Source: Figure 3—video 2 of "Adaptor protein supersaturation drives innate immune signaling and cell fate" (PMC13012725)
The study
The authors examine self-assembly of human death fold domains, small protein interaction modules (CARDs are one type) found in cell-death and innate immune signalling proteins. In human cells they use light to control when signalling starts.

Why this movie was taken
It follows one of two engineered protein pairs in HEK293T cells; a companion movie shows the other pair (APAF1 CARD with normal CASP9). Top panel (magenta): opto-NLRC4, the NLRC4 CARD fused to Cry2, which self-associates in blue light, and, per the methods, the far-red protein miRFP670nano. Bottom panel (red), same field: CASP9 with its CARD replaced by that of CASP1, tagged with mScarlet-I and induced with doxycycline. Cells receive 1 min of blue (488 nm) light and are then followed without it. The printed clock runs from -1.0 to 20.0 min; whether zero marks the start or end of the light is not stated. Scale bar 10 µm. No death or caspase reporter is shown.

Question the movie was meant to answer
How are the two proteins distributed in the cells before, during and after a brief blue-light exposure, and does this change over time?

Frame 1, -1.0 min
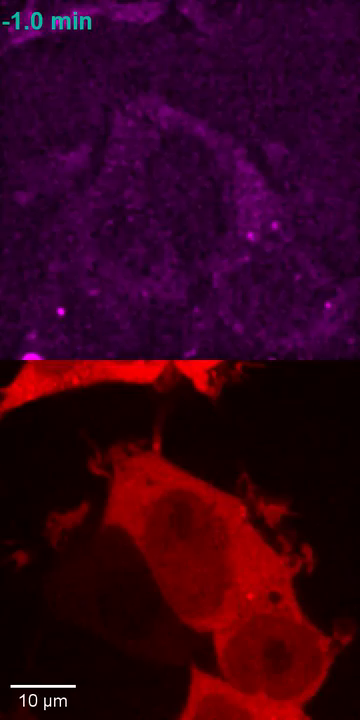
The cells carry an artificial two-part switch built from CARDs. In inflammasomes, the clustered NLRC4 CARD acts as a template on which CASP1 CARDs polymerise, crowding the attached caspases until they activate. CASP9 normally uses its own CARD to dock on APAF1 in the apoptosome, then cleaves executioner caspases. Here CASP9 carries the CASP1 CARD, so it should answer to NLRC4 instead. Blue light makes Cry2 self-associate, clustering the NLRC4 CARDs within seconds to minutes; Cry2 relaxes in the dark over minutes. The brief pulse therefore tests whether a transient seed makes CASP9 assemble, and whether any assembly outlasts the stimulus.

Before the light, CASP9 is largely soluble: it fills the cytoplasm smoothly, is sparser in the nuclei and sparsest in what are probably nucleoli. Its level varies between cells, and one neighbour has very little. Opto-NLRC4 is faint and mostly diffuse, strongest in the cytoplasm of the central cell, with a few puncta. One coincides with a small CASP9 spot near a vacuole; it could be a pre-existing co-assembly or lysosomal material, and it has not drawn in the surrounding CASP9. The cells are spread and intact, with thin surface protrusions.

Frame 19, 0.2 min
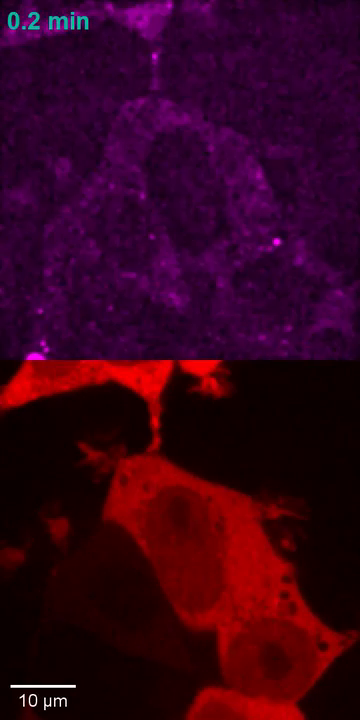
CASP9 has not yet responded to the light: it still fills the cytoplasm smoothly, remains sparser in the nuclei, and forms no growing assembly. Opto-NLRC4 is also still mostly diffuse and cytoplasmic, excluded from the nuclei. Its few puncta change place between time points, and the brightest one now, in the central cell's cytoplasm, has no clear CASP9 spot with it. The early CASP9 spot near the vacuole is gone, and others near the cell edge come and go, which fits vesicles or small particles moving through the focal plane better than growing seeds.

Zero probably marks light onset: in the companion movie, opto-APAF1 clusters first appear at 0.1 min and keep multiplying until 1.0 min. Cry2 has then had only about 12 seconds here, so any new seeds are probably too few or dim to stand out. The vacuoles that exclude CASP9, now more numerous along the central cell's margin, are probably endosomes or macropinosomes, partly revealed by focus. The cells stay spread, with ruffling protrusions still active.

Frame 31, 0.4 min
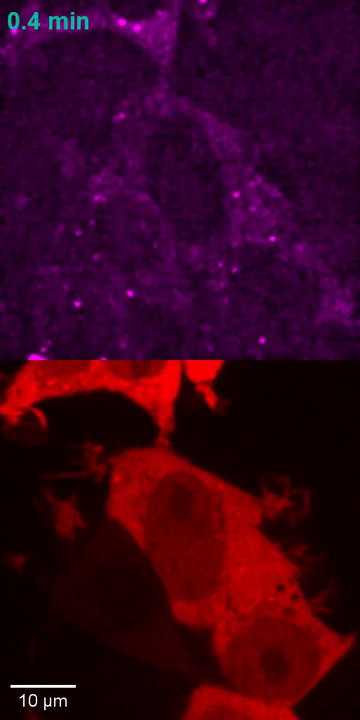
Opto-NLRC4 is probably starting to cluster. Over these roughly 12 seconds more discrete puncta stand out from its weak cytoplasmic pool, in the upper cell, along the central cell's cytoplasm and in the low-CASP9 neighbour. This is what light-driven Cry2 self-association should produce, as diffusing molecules collide and gather into small, mobile clusters. Puncta in the neighbour suggest that this first step needs little CASP9. The puncta change position between time points, however, and some existed before the light, so passing vesicles or focus changes could account for part of the increase.

CASP9 remains overwhelmingly soluble. Its cytoplasm looks slightly more granular, with tiny spots in the upper cell and near the central cell's edge, but most do not clearly match opto-NLRC4 puncta and none has depleted its surroundings. If these are early co-assemblies, recruitment has barely begun. The cells stay spread and keep remodelling their protrusions, so they show no sign of dying.

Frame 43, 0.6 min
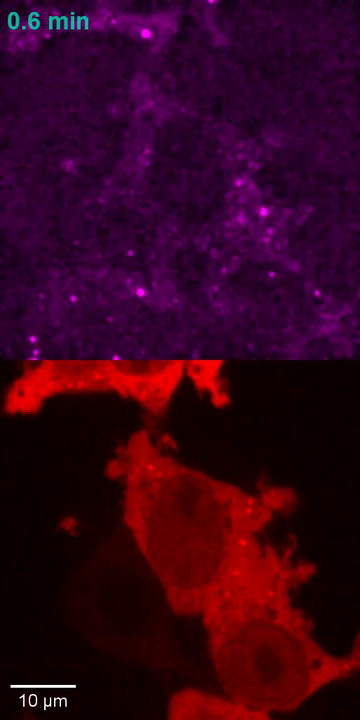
CASP9 may be starting to gather into small foci, though nearly all of it is still soluble. More distinct spots stand out above the smooth cytoplasm, beside the central cell's nucleus and along its outer cytoplasm. One lies close to an opto-NLRC4 punctum, as expected if clustered NLRC4 CARDs recruit the CASP1 CARD, but several have no clear partner and none has depleted its surroundings. Vesicles remain an alternative. Opto-NLRC4 puncta persist in the central cell, the upper cell and the low-CASP9 neighbour, supporting weak, mobile clustering without a dominant seed.

The central cell's outline changes abruptly: its smooth edge becomes ragged, with rounded, bleb-like protrusions, and its link to the upper cell becomes faint. Because this appears within about 6 seconds and the nuclear profiles shift too, a focus change probably contributes, alongside ruffling or contraction. It seems too early to attribute to executioner caspases, which normally need minutes or more to reshape a cell, but blebbing that persists would suggest a death response.

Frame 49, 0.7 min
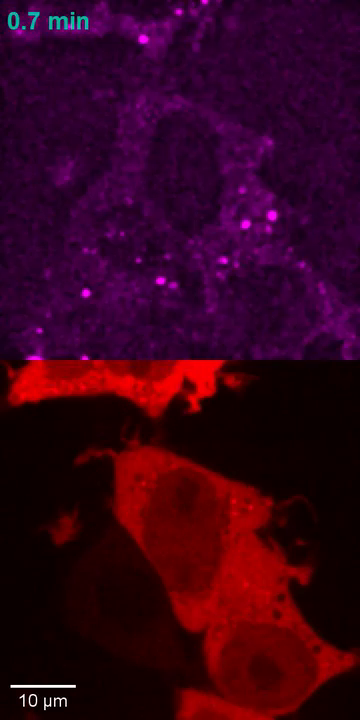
Opto-NLRC4 clustering looks stronger, while CASP9 barely follows it. Several compact opto-NLRC4 puncta now stand out more clearly, including a bright pair in the central cell's cytoplasm and others in and just beyond the low-CASP9 neighbour. This fits Cry2-driven clusters gathering more molecules, and the puncta in cytoplasm poor in CASP9 again suggest that abundant CASP9 is not required. A diffuse cytoplasmic pool remains, and the sharper exclusion from the central nucleus points to a different focal level, so some of the gain may be optical.

CASP9 keeps several small foci, beside the central nucleus and in the lobe next to it, but most have no opto-NLRC4 punctum, so they are more likely vesicles or particles than growing seeds. One of the central bright pair does have a faint CASP9 spot, a possible first co-assembly; the other has none. Soluble CASP9 shows no depletion.

The bleb-like bulges have given way to a smoother edge with thin, curling protrusions, which weakens the earlier suggestion of a death response and favours ruffling plus focus change.

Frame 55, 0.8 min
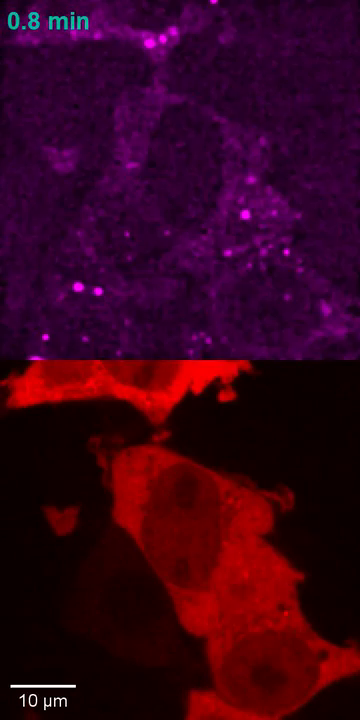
The switch is still at the seeding stage: opto-NLRC4 clusters persist and move, but CASP9 at most dots two of them. Three bright opto-NLRC4 puncta now sit together at the tip of the upper cell, and two lie just beyond the visible edge of the low-CASP9 neighbour, probably in an adjoining cell that has diffuse opto-NLRC4 but no detectable CASP9. The bright pair in the central cell has become a single strong spot. This turnover shows little net gain since 0.7 min, so the small clusters are probably diffusing or being carried through the focal plane, with some perhaps meeting and merging. Individual puncta cannot be followed with certainty across this step.

CASP9 remains smooth and undepleted, even around the upper cell's trio. The central cell's strong opto-NLRC4 spot has a faint CASP9 focus, as one of the pair had at 0.7 min, and a tiny CASP9 spot beside the lower nucleus sits on another punctum. Both are candidate co-assemblies, though vesicles could look the same. The cells keep reshaping their ruffles and stay spread, with no persistent blebbing to suggest death.

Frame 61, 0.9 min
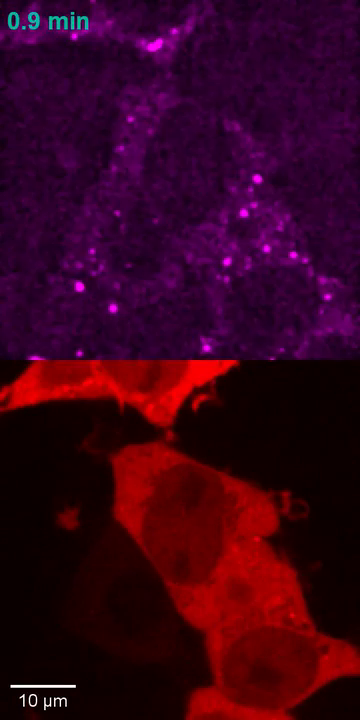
Opto-NLRC4 seeding continues, and the hint of CASP9 joining is slightly stronger. Opto-NLRC4 now forms several compact puncta across the central and lower cells' cytoplasm, where one had dominated, as expected if Cry2 clusters are still gathering molecules; different clusters entering the focal plane could add to the count. At the upper cell's tip, the trio has become one elongated spot, so those clusters may have merged, or they may simply overlap. Beyond the low-CASP9 neighbour's edge, two strong puncta lie in what is probably a cell without detectable CASP9.

The CASP9 spot beside the lower nucleus is again paired with an opto-NLRC4 punctum, and a second compact pair has appeared at the notch below the central cell's lobe. This makes co-assembly more plausible, although vesicles carrying both signals remain possible. CASP9 is also slightly brighter near the upper cell's elongated cluster. Nearly all of it remains soluble, with no depletion, so recruitment is at most local and has not spread. Ruffles retract and curl while the cells stay spread, with no sign of death.

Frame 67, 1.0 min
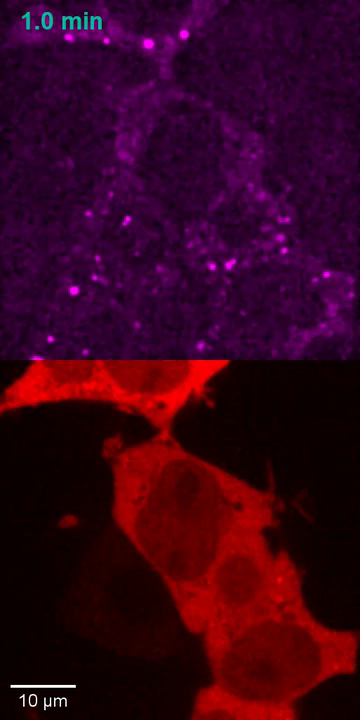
Opto-NLRC4 has clustered step by step through the first minute, and CASP9 may be starting to gather beside some of the clusters. The signal held in puncta is now a little over twice that at 0.0 min, and bright puncta have risen from about 4 to 18. The companion's opto-APAF1 clusters also multiply until 1.0 min, so zero probably marks light onset and the pulse is ending about now. Several opto-NLRC4 puncta line the outer cytoplasm next to the small middle nucleus, and CASP9 forms a few brighter patches in about the same place. This fits the NLRC4 CARD recruiting the CASP1 CARD, but a folded, thicker cell edge or vesicles could also brighten CASP9 there. Surrounding CASP9 is not depleted.

Separate spots have replaced the upper cell's elongated cluster, so overlap now seems likelier than the stable merger I suggested. One dominant punctum persists beyond the low-CASP9 neighbour, among weaker ones. The middle nucleus, a faint shadow at 0.9 min, is abruptly wider and clearer, so a focus change probably accounts for some of this turnover. Ruffles keep remodelling, and the cells stay spread.

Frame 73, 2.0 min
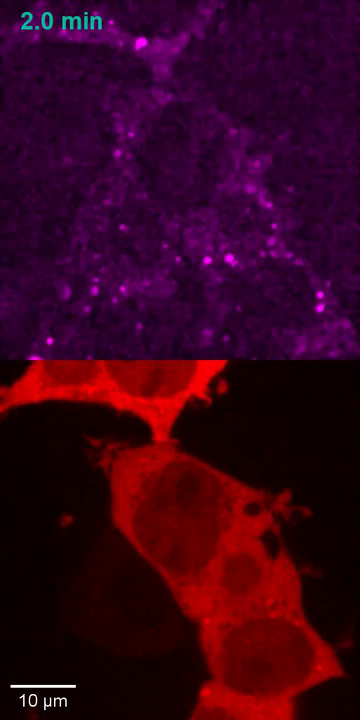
CASP9 is now probably joining some opto-NLRC4 clusters, though only a tiny share of it. A compact CASP9 spot at the junction above the lower nucleus coincides with a strong opto-NLRC4 punctum. Small CASP9 foci along the outer cytoplasm below the middle nucleus, and another near the lower cell's tip, also match puncta. Such repeated pairing fits clustered NLRC4 CARDs capturing the CASP1 CARD and strengthens the 1.0 min reading, although vesicles carrying both signals remain possible. Another bright punctum nearby has no clear CASP9 partner, so recruitment is patchy. Soluble CASP9 is not depleted, so no assembly has spread. The light has probably been off for about one minute, and opto-APAF1 clusters in the companion movie are also still near their peak, so survival this far does not yet separate slow Cry2 relaxation from self-sustaining CARD assembly.

The ruffling edge below the central cell's lobe has narrowed a notch into an almost enclosed gap, perhaps a cleft between adjoining cell bodies. Beside it a vacuole is now larger and rounder, which suggests ongoing macropinocytosis, perhaps with some focus change, rather than death.

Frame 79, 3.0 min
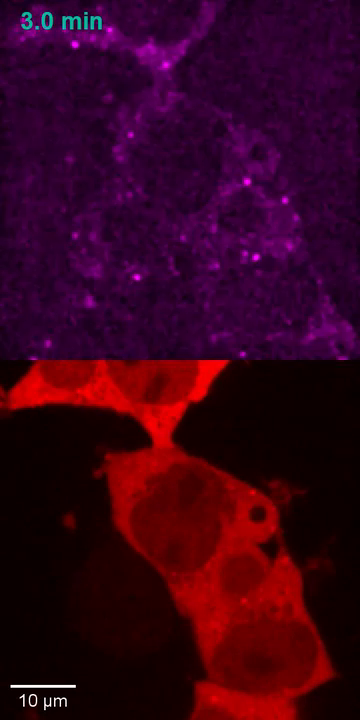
Opto-NLRC4 clusters are sparser in this view, and CASP9 has not formed an assembly that visibly sustains itself. Fewer and dimmer opto-NLRC4 puncta remain: the bright clusters at the upper cell's tip, at the junction above the lower nucleus and at the lower cell's tip have gone, and the low-CASP9 neighbour and the area beyond it have lost most of theirs. Cry2 relaxing in the dark could release molecules, and opto-APAF1 clusters in the companion fall by a similar share at this time. But mobile clusters leaving the focal plane would look the same, and one time point cannot tell them apart.

The CASP9 foci paired with those clusters at the two lower sites have vanished too, so the 2.0 min co-assemblies were at most transient or mobile. One small CASP9 focus beside the central cell's gap still coincides with an opto-NLRC4 punctum; others, above the lower nucleus and near the vacuole, do not. Soluble CASP9 remains undepleted.

The vacuole now appears as a rounder hole that excludes both proteins, enclosed by a smooth cytoplasmic rim, supporting macropinocytosis. The cells stay spread, without blebbing.

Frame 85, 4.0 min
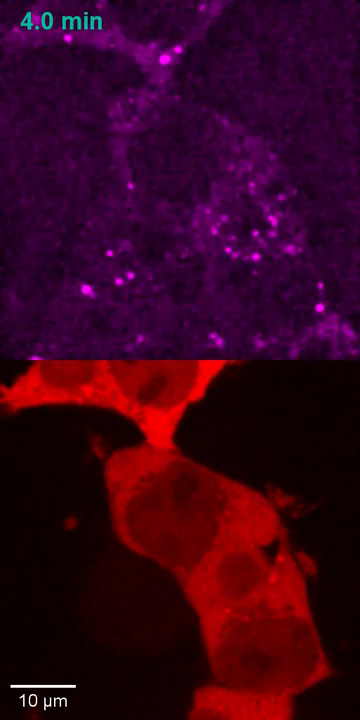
Opto-NLRC4 is still clustered about three minutes after the light, and CASP9 joins it at a few places, though still in small amounts. Many opto-NLRC4 puncta surround the middle nucleus. Two compact CASP9 foci between this nucleus and the cell edge, and another in the cytoplasm below it, coincide with puncta. Several matches in one region favour NLRC4 CARD clusters capturing the CASP1 CARD over chance overlap, although shared vesicles remain possible, and many other puncta there have no CASP9 focus.

Bright puncta have also returned beyond the low-CASP9 neighbour's edge and at the upper cell's tip, bringing the signal in puncta back to about its 1.0 min level, so the sparser view at 3.0 min was mostly movement through the focal plane. Opto-APAF1 clusters in the companion movie have by now lost nearly half their signal. That hints at CARD contacts holding opto-NLRC4, but Cry2 has not had long to relax. Soluble CASP9 is not visibly depleted, so recruitment has not spread.

The vacuole is no longer visible in the central cell's lobe, having collapsed, moved or left focus; the cells remain spread, without sustained blebbing.

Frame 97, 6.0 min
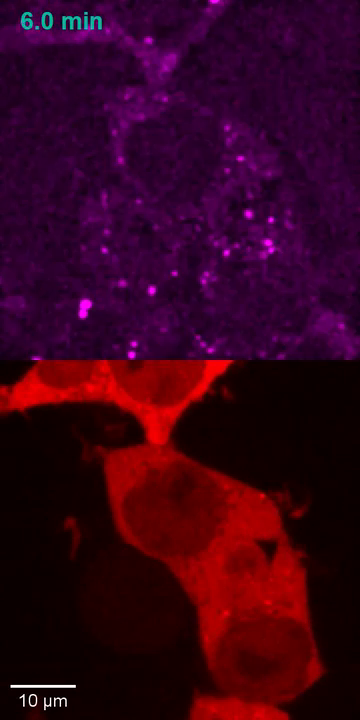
Opto-NLRC4 clusters are outlasting the light by about five minutes, and CASP9 still joins only some of them. Two small CASP9 foci, between the shrinking profile of the middle nucleus and the lower nucleus, coincide with opto-NLRC4 puncta. This repeats the 4.0 min pairing in the same region and supports capture of the CASP1 CARD, though shared vesicles remain possible. A CASP9 spot near the central cell's outer edge has no clear partner. Since soluble CASP9 is undepleted, these contacts have not set off visible self-propagating polymerisation.

Beyond the low-CASP9 neighbour, a bright opto-NLRC4 cluster is now a touching pair. CASP9 there is barely above empty background, about 2% of the central cell's level or less, so stable clusters can drift and meet with almost no CASP9. By contrast, the upper cell's tip gathered a large cluster around 5.0 min and then lost it from view, probably by movement or focus change. The signal in opto-NLRC4 puncta has not fallen, whereas opto-APAF1 clusters in the companion are down to about 40%, which favours NLRC4 CARD contacts over slow Cry2 relaxation. The cells stay spread, with no sign of death.

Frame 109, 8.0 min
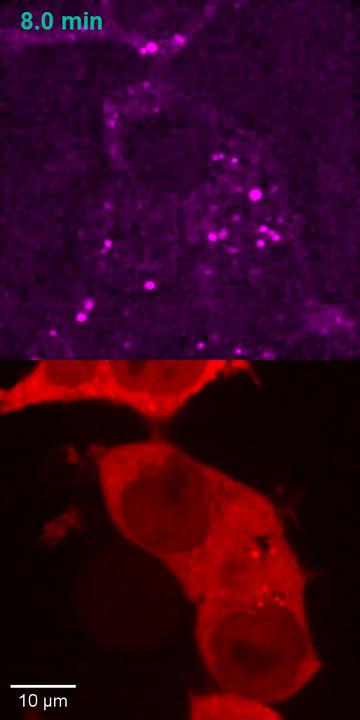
CASP9 now joins opto-NLRC4 clusters more strongly, about seven minutes after the pulse. The strongest opto-NLRC4 cluster in the central cell has a compact CASP9 focus that was already present at 7.0 min and has moved about 3 µm with it to the shrinking, ragged gap. It is probably the smaller punctum seen nearby at 6.0 min, which had little CASP9 and roughly doubled by 7.0 min. A trio of puncta above the lower nucleus also has matching CASP9 foci. This agreement in space and motion supports CASP1 CARD capture by persistent NLRC4 CARD clusters, although a tiny dark void among the trio's foci keeps vesicles possible.

Recruitment stays selective: a bright opto-NLRC4 pair nearby has no clear CASP9 partner, and soluble CASP9 is not visibly depleted. The touching clusters beyond the low-CASP9 neighbour have separated, so they had met without fusing.

The bridge from the upper cell thins to a faint strand, through retraction or focus change. No cell blebs or rounds up.

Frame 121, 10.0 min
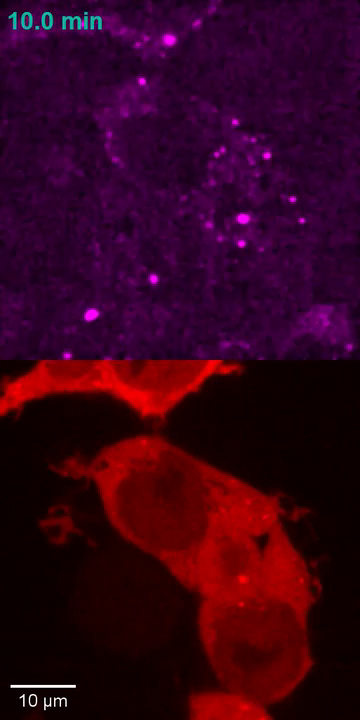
Opto-NLRC4 clusters appear to be consolidating locally about nine minutes after the pulse, and CASP9 stays with them. In the central and lower cells' cytoplasm, several separate puncta at 9.0 min have given way to one dominant cluster beside the small middle nucleus and a smaller one above the lower nucleus. Each coincides with a compact CASP9 focus, as do fainter puncta at the central cell's upper edge and outer margin. This repeated matching favours CASP1 CARD capture over chance, but soluble CASP9 remains undepleted and has not polymerised widely.

Beyond the low-CASP9 neighbour, the two clusters drew together again and now form one elongated body, perhaps by sticking or merging, though overlap looks the same. The signal in opto-NLRC4 puncta is still about 80% of that at 1.0 min, whereas opto-APAF1 clusters in the companion movie, on the same Cry2 switch, have fallen to about 11%. Slow Cry2 decay alone therefore no longer explains the persistence, and NLRC4 CARD contacts probably do.

The central cell's gap is again a sharp triangle, so its earlier shrinkage was probably reversible remodelling or focus change. The cells show ruffles but no rounding or sustained blebbing.

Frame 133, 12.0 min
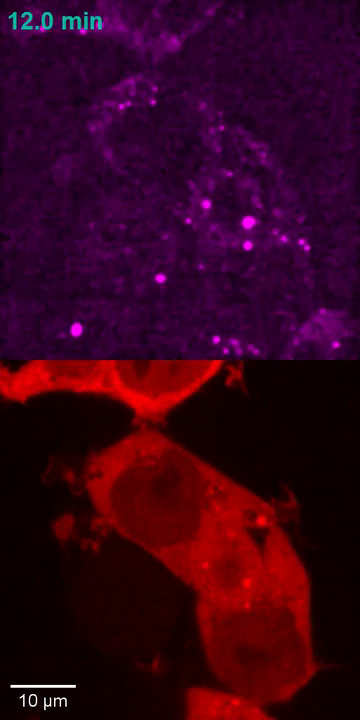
CASP9 is now held in a few long-lived opto-NLRC4 assemblies, eleven to twelve minutes after the light. The dominant cluster by the middle nucleus and its smaller companion above the lower nucleus kept their matching CASP9 foci at 10.0, 11.0 and 12.0 min, shifting together by only about a micrometre. A third pair appears by 12.0 min on the other side of that nucleus. Such joint persistence favours CASP1 CARD capture over passing vesicles. Soluble CASP9 is still not visibly depleted, so capture stays local.

At the central cell's upper edge, a CASP9 and opto-NLRC4 pair lasts until 11.0 min, then gives way to small puncta, through dispersal or movement. A bright CASP9 patch beside the gap, next to a vacuole at 11.0 min, has only weak opto-NLRC4 and may be folded membrane or a vesicle.

Beyond the low-CASP9 neighbour, the joined body moved about 3 µm as one and became more compact, making sticking or merging likelier than overlap. Opto-APAF1 clusters in the companion are nearly gone by now, so survival in the dark points to stable CARD contacts rather than slow Cry2 decay. The cells remain spread.

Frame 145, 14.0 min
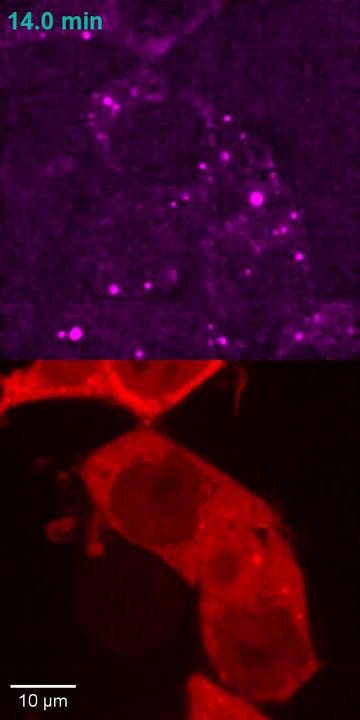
CASP9 now travels with the dominant opto-NLRC4 assembly, thirteen to fourteen minutes after the light. After holding its place beside the middle nucleus until 13.0 min, the cluster moves roughly 3-4 µm toward the gap by 14.0 min, and its CASP9 focus moves with it. This strengthens the case for physical attachment, probably through CARD contacts, although a carried vesicle containing both proteins would also move this way. Its smaller companion disappears by 13.0 min, by merging, dispersing or leaving focus.

New matched pairs appear by 14.0 min beside the central nucleus and along the lower cell's outer cytoplasm, so capture still occurs at several small sites, or such sites are drifting into focus. Soluble CASP9 remains undepleted, with no spreading polymerisation.

The CASP9 patch by the gap, which never gained a clear partner, is gone, supporting folded membrane or a vesicle. Elsewhere, a bright opto-NLRC4 cluster at the upper cell's tip appears only at 13.0 min, showing how mobile these assemblies are. The cells remain spread, with ruffles but no rounding.

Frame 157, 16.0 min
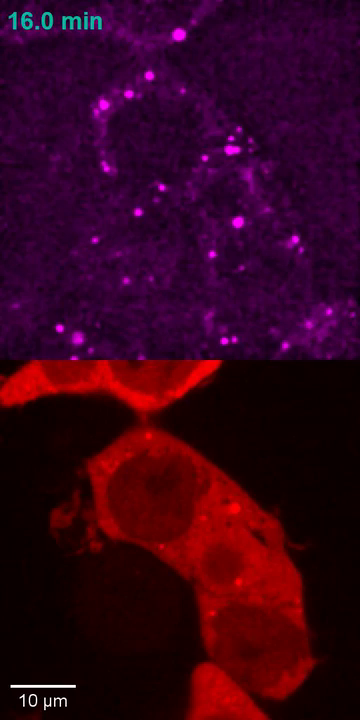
CASP9 is now captured at more sites than before, fifteen to sixteen minutes after the light. Compact CASP9 foci match opto-NLRC4 puncta at the central cell's upper tip and lower margin, beside the gap, around the middle nucleus and along the lower cell's outer edge. So many matches make coincidence unlikely and favour CASP1 CARD capture by persistent NLRC4 CARD clusters. In other work, Cry2-driven clusters of the CARD9 CARD fell to background by about 20 min after a pulse [PMC9342958], and opto-APAF1 clusters in the companion movie are already down to about 5%. Opto-NLRC4 clusters hold at least as much signal as at 1.0 min, so their CARDs probably sustain them.

The dominant assembly becomes larger and elongated at 15.0 min, perhaps by merging, with its CASP9 focus still attached, but leaves that place by 16.0 min. The smaller pair below the middle nucleus, about 5 µm away, could be its remnant; focus change or dispersal is equally possible. Beside the gap, a CASP9 patch precedes a strong matching opto-NLRC4 cluster, possibly reflecting consolidation of weaker puncta there.

Soluble CASP9 remains undepleted, and no cell rounds up or blebs persistently.

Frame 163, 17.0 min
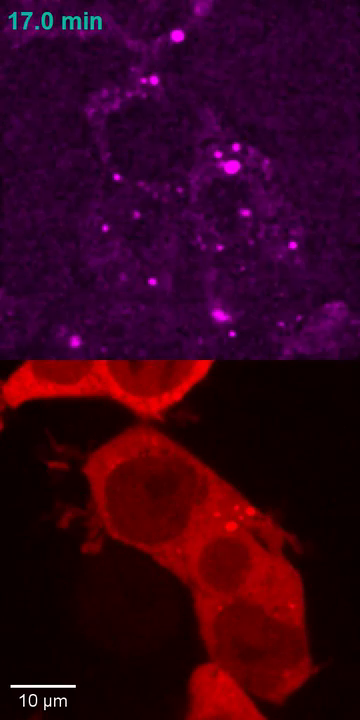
CASP9 is gathering with opto-NLRC4 in a tight group of assemblies between the middle nucleus and the gap, sixteen to seventeen minutes after the light. One large opto-NLRC4 cluster and two smaller ones each have a matching compact CASP9 focus. The large cluster is probably the one beside the gap at 16.0 min, now bigger and about 2.5 µm closer to the nucleus. A bright CASP9 focus nearer the gap has only weak opto-NLRC4, perhaps because a small seed has gathered more CASP9, or because it is a vesicle.

Capture is redistributing rather than rising everywhere. The pair below the middle nucleus is weaker. Along the central cell's upper margin, most puncta have given way to smaller ones without clear CASP9 foci, while a bright punctum near the upper tip remains with only faint CASP9. A broader, sharper middle nucleus suggests that focus change contributes. Soluble CASP9 remains undepleted, so assembly stays local.

Thin protrusions extend from the central cell and the gap reopens, but no cell rounds up.

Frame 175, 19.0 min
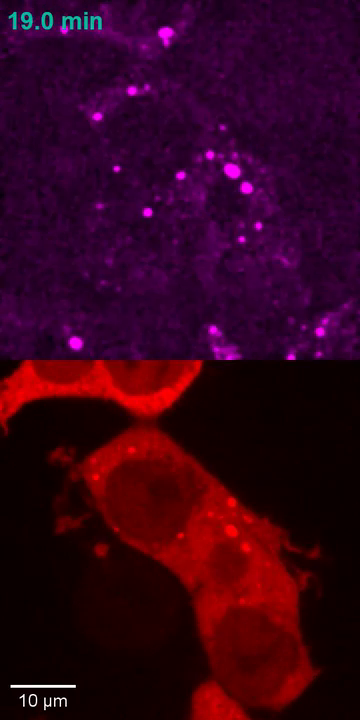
CASP9 is now captured at many sites through the central cell, roughly eighteen to nineteen minutes after the light. Compact CASP9 foci match opto-NLRC4 puncta at the cell's upper corner, along its inner margin and between the central and middle nuclei, making this the widest matching so far. The upper-tip cluster has a compact CASP9 focus again by 18.0 min, so its faintness at 17.0 min was probably movement or focus change.

The dominant assembly holds its place, with CASP9 attached, for the full two minutes. Beside it, a second opto-NLRC4 cluster has a faint CASP9 focus at 18.0 min and a stronger one at 19.0 min. This fits continued CASP1 CARD recruitment, although better focus could contribute. The CASP9-rich focus near the gap shifts about 3 µm and still has little opto-NLRC4, keeping a vesicle possible.

Beyond the low-CASP9 neighbour, a bright opto-NLRC4 cluster persists in cytoplasm without detectable CASP9. Elsewhere, soluble CASP9 remains abundant, and the cells stay spread.

